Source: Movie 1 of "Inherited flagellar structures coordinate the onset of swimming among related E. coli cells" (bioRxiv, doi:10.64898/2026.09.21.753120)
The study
The authors grow E. coli MG1655 in a mother machine, a microfluidic chip with narrow dead-end growth trenches (25 x 1.4 x 1.4 µm) opening onto a channel of flowing medium. They follow flagellar gene expression in single cells over many generations, and use exit from a trench as their readout of swimming.

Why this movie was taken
It is part of setting up the platform and growth conditions. The strain is Mot++, isolated from the outer ring of a soft-agar swarm assay and checked for an insertion in the flhDC promoter. The trenches are washed in sequence with cell-free medium filtered from a batch culture sampled every 30 min across its growth curve. Top panel: PClassII-mVenus, a transcriptional reporter from the fliA promoter (Class II flagellar genes). Bottom panel: PrpsL-mKate2, a constitutive marker used to outline cells. Both panels are greyscale and labelled in the frames. Imaging at 37 °C; the methods give 3 min between images for most experiments, but no clock is printed and this movie's interval is not stated. Scale bar 5 µm.

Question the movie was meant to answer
How do Class II reporter signal and the cells occupying the trenches behave as the medium is changed along the growth curve?

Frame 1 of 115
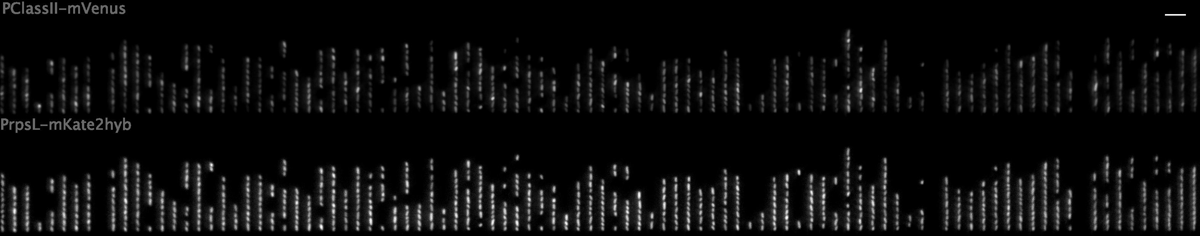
Each trench holds a file of E. coli, probably packed against its closed end where the columns share a common base, with medium flowing past the other end. In growing cells, division would push the file outward until cells spill into the flow, while a swimming cell could leave by itself. Flagella are built through a cascade: FlhDC switches on Class II genes for the hook and basal body and for FliA, which then drives Class III genes for flagellin and chemotaxis. In Mot++, the insertion upstream of flhDC is expected to raise FlhDC. PClassII-mVenus therefore reports the cascade's middle step, not swimming itself, and because mVenus is stable, its level reflects synthesis set against dilution by growth. Medium from successive points of a batch culture will test how nutrient state changes both.

At the start, the cells already express Class II genes, but unevenly: bright and dim neighbours share a trench while mKate2 outlines nearly all of them. The cells are short, roughly 1.5–2.5 µm, many trenches are only partly filled, and some files have gaps. This fits recently loaded, slow-growing or stationary-phase cells that have not yet pushed outward, though earlier departures could also leave gaps. One frame cannot show growth or motility.

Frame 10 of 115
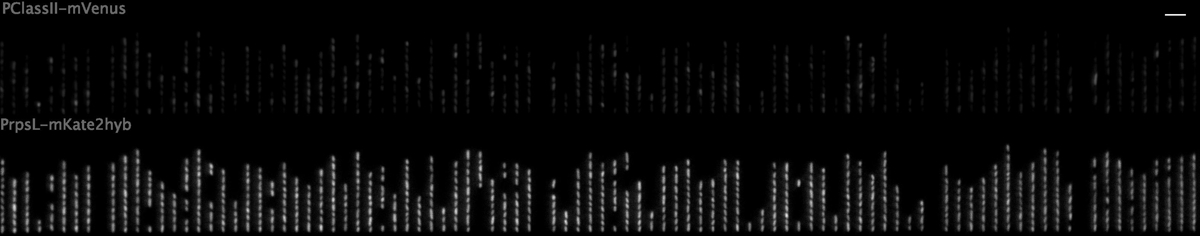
The cells are losing PClassII-mVenus almost everywhere and together. Signal per cell falls to roughly a third to a half, in similar proportion for bright and dim cells, while mKate2 per file is unchanged. Growth cannot explain this: files lengthen only about 1.2-fold, and dilution would leave the total mVenus in a file intact, yet that total also falls to roughly a third. Fluorescence is therefore being lost and little replaced. Low Class II promoter activity after a medium change would explain the lack of replacement, but the loss itself needs bleaching, proteolysis or quenching of mVenus, so the dimming does not prove that the promoter is off.

Loosely packed cells also move. One short file of about five cells lifts off its closed end as a group and is gone within a few frames while its neighbours stay, and by the end another file nearby has lifted off too. Elsewhere the movement is inward: two files slide back to close gaps, and a lone outer cell begins to drop toward the base. Swimming on flagella built earlier could do this, since a falling reporter does not dismantle existing flagella, but diffusion or drift could also move loose cells either way.

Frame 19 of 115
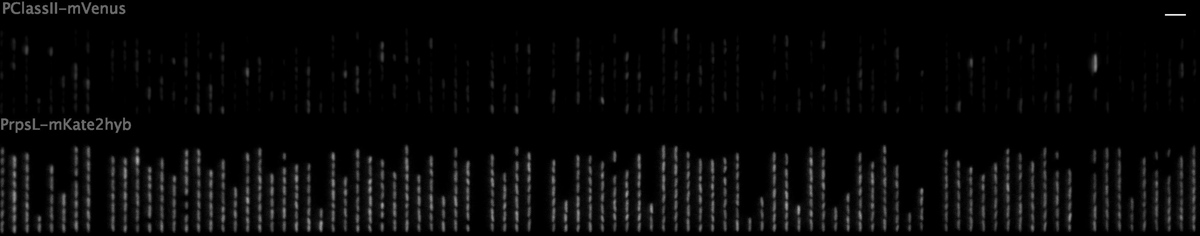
The cells are now growing clearly, with Class II expression diverging between them. Sparse files that barely lengthened before now extend about 1.5-fold, files advance outward, and in one trench the basal cells grow up to close the gap beneath an outer pair. mKate2 per cell falls about as this growth would dilute it. PClassII-mVenus falls further than that at first, so fluorescence is still being lost as well as diluted.

The decline bottoms out near frame 16, and by the end a scattered minority is brighter again. One cell, already brighter than its neighbours, elongates and intensifies by more than half while moving outward. Bleaching and dilution would only dim it, so it is probably making new reporter. Patchiness under a shared medium fits the stochastic Class II pulses known from single E. coli cells (PMC13716390), even if FlhDC is raised here.

Cells also move within and out of trenches. In one trench a group of several outer cells, already separated from the basal cells, abruptly disappears. In another, the lone outer cell completes an inward move of about 10 µm and comes to rest against the basal cell, in a direction neither growth nor washout would carry it. Its mVenus is weak, so swimming with older flagella and passive drift both remain possible.

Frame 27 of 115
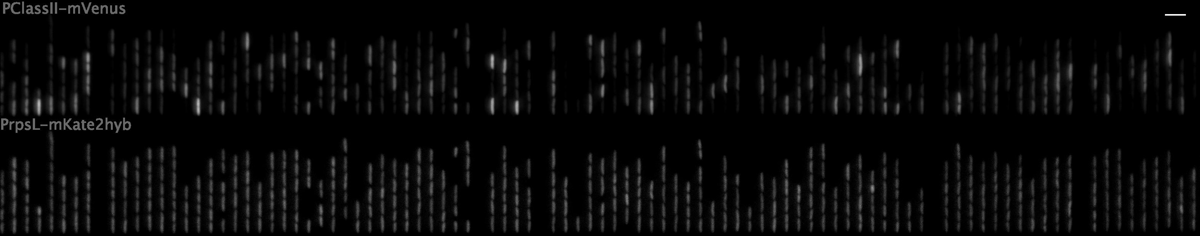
Class II expression is now climbing across many cells while they grow, so mVenus synthesis must outpace dilution there. mKate2 keeps fading over the same interval, which argues against a general gain in brightness. The rise is uneven: a few cells become very bright while neighbours stay dim. In one sparsely filled trench, the cells at the closed end elongate and brighten together, probably relatives sharing a recent promoter pulse or inherited regulator. Faster growth may itself promote this, since flagellar number rises with growth rate through FlhDC in chemostat cultures (PMC5259725), but the medium stage is not shown.

Growth carries outer cells to the trench mouth, where several tilt, probably bent by the flow. Yet some files collapse abruptly: one full file shrinks to its basal remnant within a frame or two, and elsewhere an outer pair separates before vanishing. In another file the cells spread apart, the base empties over several micrometres, and a cell is back at the closed end one frame later. Growth cannot open such gaps or carry cells inward, so swimming is plausible, though diffusion or flow could move loose cells. The early bright cell also disappears from near the mouth; growth, flow or swimming could have removed it.

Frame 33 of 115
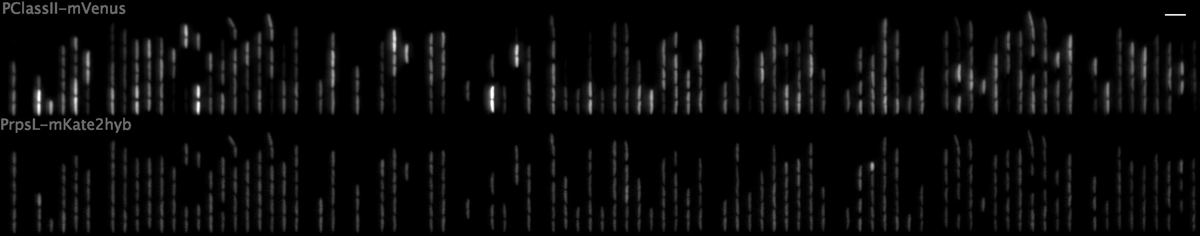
The cells keep raising Class II expression while some move along their trenches in ways growth cannot explain. The clearest is a strongly PClassII-mVenus-positive cell at a closed end: it shifts about 10 µm outward, leaving empty space behind it, lingers beneath a dimmer cell, constricts, then moves back inward. Its two daughters, now separated, sit brightly at the closed end. Neither growth nor washout should carry cells inward, so swimming inside the trench is the likely reading, although thermal drift in a loosely fitting trench remains possible.

Next door, a bright cell creeps outward above a much dimmer basal cell, consistent with being pushed, then appears as a pair near the mouth with a wide gap below. Whole-file losses, rare until now, become frequent: about eight of the roughly 93 occupied trenches lose every cell, and others lose their outer cells. Most of these emptied files were only moderately bright, while some of the brightest cells remain at closed ends, so high Class II output alone does not predict immediate exit.

Median mVenus about doubles while mKate2 fades, supporting promoter activation that outpaces dilution, still with large differences between cells.

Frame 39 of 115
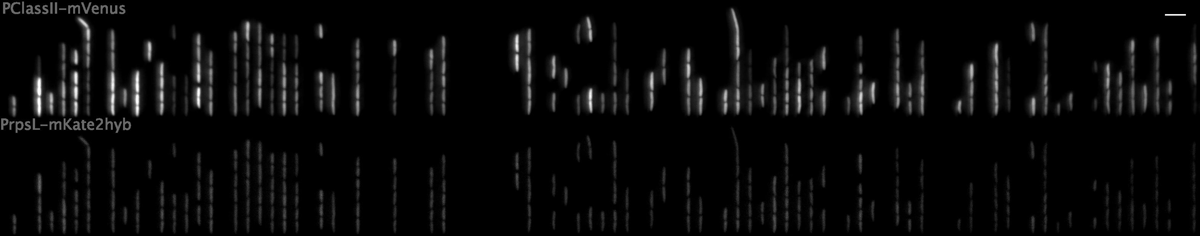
The population is shifting from filling trenches by growth to leaving them. Whole files peel away from the closed end. In one trench four or five cells shift outward together, leaving the base empty. They thin out at the mouth until a single bright cell remains. Elsewhere, a very bright closed-end pair vanishes between consecutive frames. Pushing by growth cannot remove these innermost cells, so swimming, perhaps with motile cells carrying or unblocking others, is probable, though passive escape of loose cells remains possible.

The two bright daughters shuttle together: about 8 µm outward, back to the closed end, then outward again. This repeated reversal strengthens the swimming reading, without excluding diffusion.

The cells that stay still elongate, and many intensify in PClassII-mVenus while mKate2 remains faint, consistent with continued Class II activation. Yet dim files lose their outer cells and some bright basal files stay put, so reporter level still does not predict departure. Delays in flagellar assembly downstream of Class II could explain this.

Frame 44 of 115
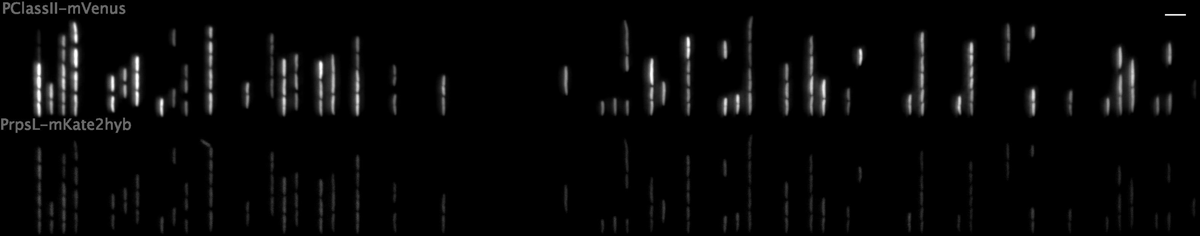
The population is now emptying its trenches faster than growth refills them: roughly a third of the trenches occupied at the start of this interval have lost every cell. The losses are spread over successive frames, which fits individual onsets of motility better than a single flow surge.

The cells often leave in stages. In one trench the outer cells separate from a basal pair, reach the mouth and tilt there while the pair stays, then the pair vanishes too. In another, a file intact for several frames drops to two basal cells, and next a single bright cell sits more than 10 µm out with nothing behind it. Growth cannot move that cell, so swimming is probable, though diffusion of loose cells remains possible.

The cells are still growing: one beside that trench elongates, divides, then both daughters disappear. Many remaining cells brighten in PClassII-mVenus as mKate2 stays faint, so Class II synthesis probably continues to outpace dilution. Yet dim and bright files both empty, and some bright basal cells stay, so departure still does not follow instantaneous reporter level.

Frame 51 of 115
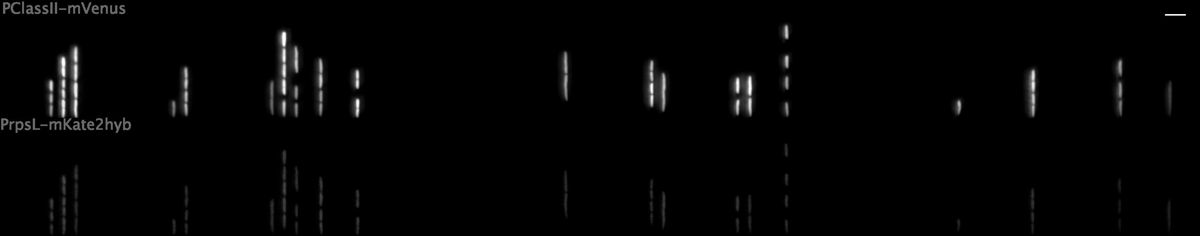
The population continues its exodus: more than half of the trenches occupied at the start are now empty. Growth is still fast, so supply is not what fails. One basal pair becomes four cells before losing its outermost, and a neighbouring file reaches about six cells, packed to the closed end, then vanishes whole between consecutive frames.

The most telling file is a compact one that spreads in a single frame into well-separated cells along its trench. Pushing cannot open gaps between every neighbour, so individual swimming is likely. In another trench the innermost cells move outward, then reappear at the closed end. By contrast, one cell suspended mid-trench elongates to a probable pair yet stays, weakening a flow surge as a general cause, though it may simply be wedged.

Remaining cells are mostly bright in PClassII-mVenus while mKate2 stays faint. Some retained files brighten in place, consistent with continued Class II synthesis; loss of dim cells also raises the average. Bright files leave and bright files stay, suggesting a later step, perhaps flagellar assembly or Class III expression, times departure.

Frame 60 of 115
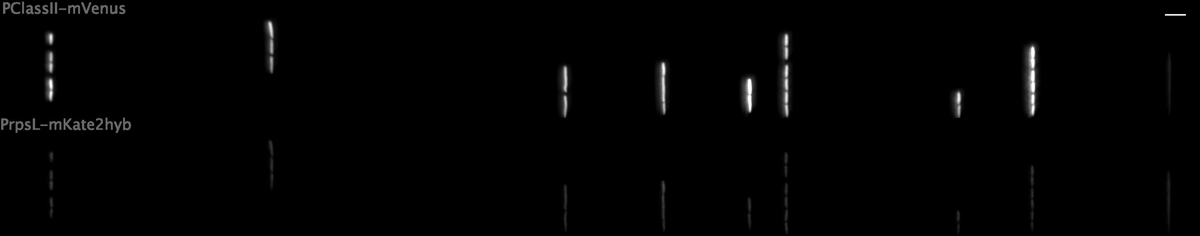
The population keeps leaving: about 20 occupied trenches fall to nine, and growth still cannot explain the losses. Two neighbouring files lengthen to about seven bright cells. One then drops to a basal pair before vanishing; the other drops in a single frame to a pair sitting clear of the closed end, and then is empty. Another file, intact one frame earlier, sits about 10 µm outward with its outermost cell bent at the mouth. Swimming remains the likely cause, although loose cells could be carried out passively.

Separation does not commit cells to exit. The file that had spread along its trench regroups and grows to about six cells, and a neighbour of the lost files separates, closes up, then shifts outward with new gaps. This fits swimming back and forth in confinement.

Most remaining cells are strongly PClassII-mVenus-positive. The exception is one long, dim cell with no visible septum, probably a filament. It doubles in length while mVenus halves and mKate2 per length stays level, just what dilution predicts if Class II synthesis has stopped. Its retention fits a requirement for Class II expression, but a long filament may also be wedged, and bright files remain too, so expression alone does not set departure time.

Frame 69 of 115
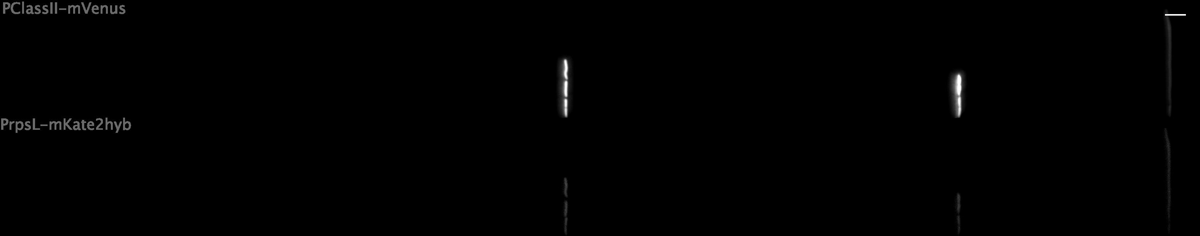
The population is down to three occupied trenches, but the largest loss needs caution. Five strongly PClassII-mVenus-positive files vanish between two consecutive frames. Two had already shifted outward, but three were still compact. The survivors lengthen by only a normal step across that frame and do not move, so a long recording gap is unlikely; coinciding exits or a brief flow or medium disturbance remain possible.

A later exit is more informative. One bright file opens gaps along its trench, partly closes up near the base, then jumps outward, bends at the mouth and is gone within a few frames, while its neighbours remain. Swimming is likely there.

The survivors still grow. A bright basal pair lengthens about 1.7-fold, its outer cell constricts and its dimmer basal cell brightens, so Class II synthesis outpaces dilution. Another bright file loses its outermost cell and regrows. The dim filament elongates at a similar rate until it fills its trench and bends into the flow, as a non-motile cell pushed out by growth would. Its mVenus stops falling near frame 63 and then roughly doubles while mKate2 stays level, so its Class II promoter has probably switched back on, though it remains far dimmer than the others. Low Class II expression accompanies retention here without slower growth, but this is one cell.

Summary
In *E. coli*, FlhDC activates Class II flagellar genes, and these lead on to flagellar assembly and swimming. In a trench, growth pushes cells outward, while swimming can empty even the closed end. At frame 1, short, probably slow-growing Mot++ cells carried uneven PClassII-mVenus. To about frame 16 mVenus fell, more than growth could dilute: total signal per file dropped to about a third by frame 10 while files lengthened only 1.2-fold. Growth resumed from about frame 10, a bright minority appeared, and by frames 27–39 many cells brightened while mKate2 faded, so Class II synthesis outpaced dilution. A few loose cells moved inward as early as frames 5–11; from about frame 24 files increasingly spread, and cells moved out and back, in ways growth cannot explain. Occupied trenches fell from 95 to about 84 at frame 33, 48 at frame 44, 20 at frame 51 and three at frame 69: two bright files and one dim filament spilling outward. The notes end there. In the later frames these three survivors stay, their growth slows from about frame 72 and stops by about frame 84, and mVenus halves or more within about three frames near frame 82. Times are frame numbers because the interval is unstated.

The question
The movie answers this partly. Class II signal fell early (frames 1–16), rose strongly but unevenly during growth (frames 19–39), and trenches emptied as it rose (frames 28–69). Swimming is the likely main cause, best supported by separated cells and inward returns (frames 24–60). Elsewhere, motile MG1655 left similar channels and a paralysed MotA mutant did not (PMC13716390), and in another movie of this study, of cells under conditioned medium, most files stayed for 400 frames. The loss of five files after frame 60 could include a disturbance, although survivors neither moved nor skipped growth. Reporter level did not predict exit time: bright cells stayed and dim ones left. The signal does fall again near frame 82, in all three survivors at once and without growth, too fast for dilution; quenching, loss of mVenus or an imaging change could explain it, so it does not show promoter shut-off. The frames show neither medium stage nor flagella, so changes cannot be assigned to points on the growth curve.

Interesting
First, some bright cells move outward, return to the closed end and move out again before leaving (frames 24–60). Swimming may begin well before exit, so exit could lag motility onset. Confidence is moderate, since loose cells also drifted inward around frames 5–11, when mVenus was falling. Fast imaging with labelled flagellin, alongside *motA* and *fliC* mutants, would test it.

Second, one dim, septum-free filament stayed while bright cells left its trench. To about frame 63 its mVenus fell just as growth would dilute it, so its Class II promoter was probably off; it then roughly doubled by frame 69. That reversal suggests a long off-period between pulses rather than a mutant that lost high FlhDC. Confidence is low, because it is one cell and its length may have wedged it in place. Following more such lineages with a membrane stain would help.

Third, mKate2 faded strongly as growth began, although ribosomal promoters usually rise with growth rate. Total mKate2 per file stayed nearly constant at first, and mKate2 about doubled in the survivors as growth stopped (frames 70–86). Both fit dilution of a stable, slowly maturing reporter better than bleaching, with moderate confidence. A faster-maturing reporter and *rpsL* transcript measurements would test it.

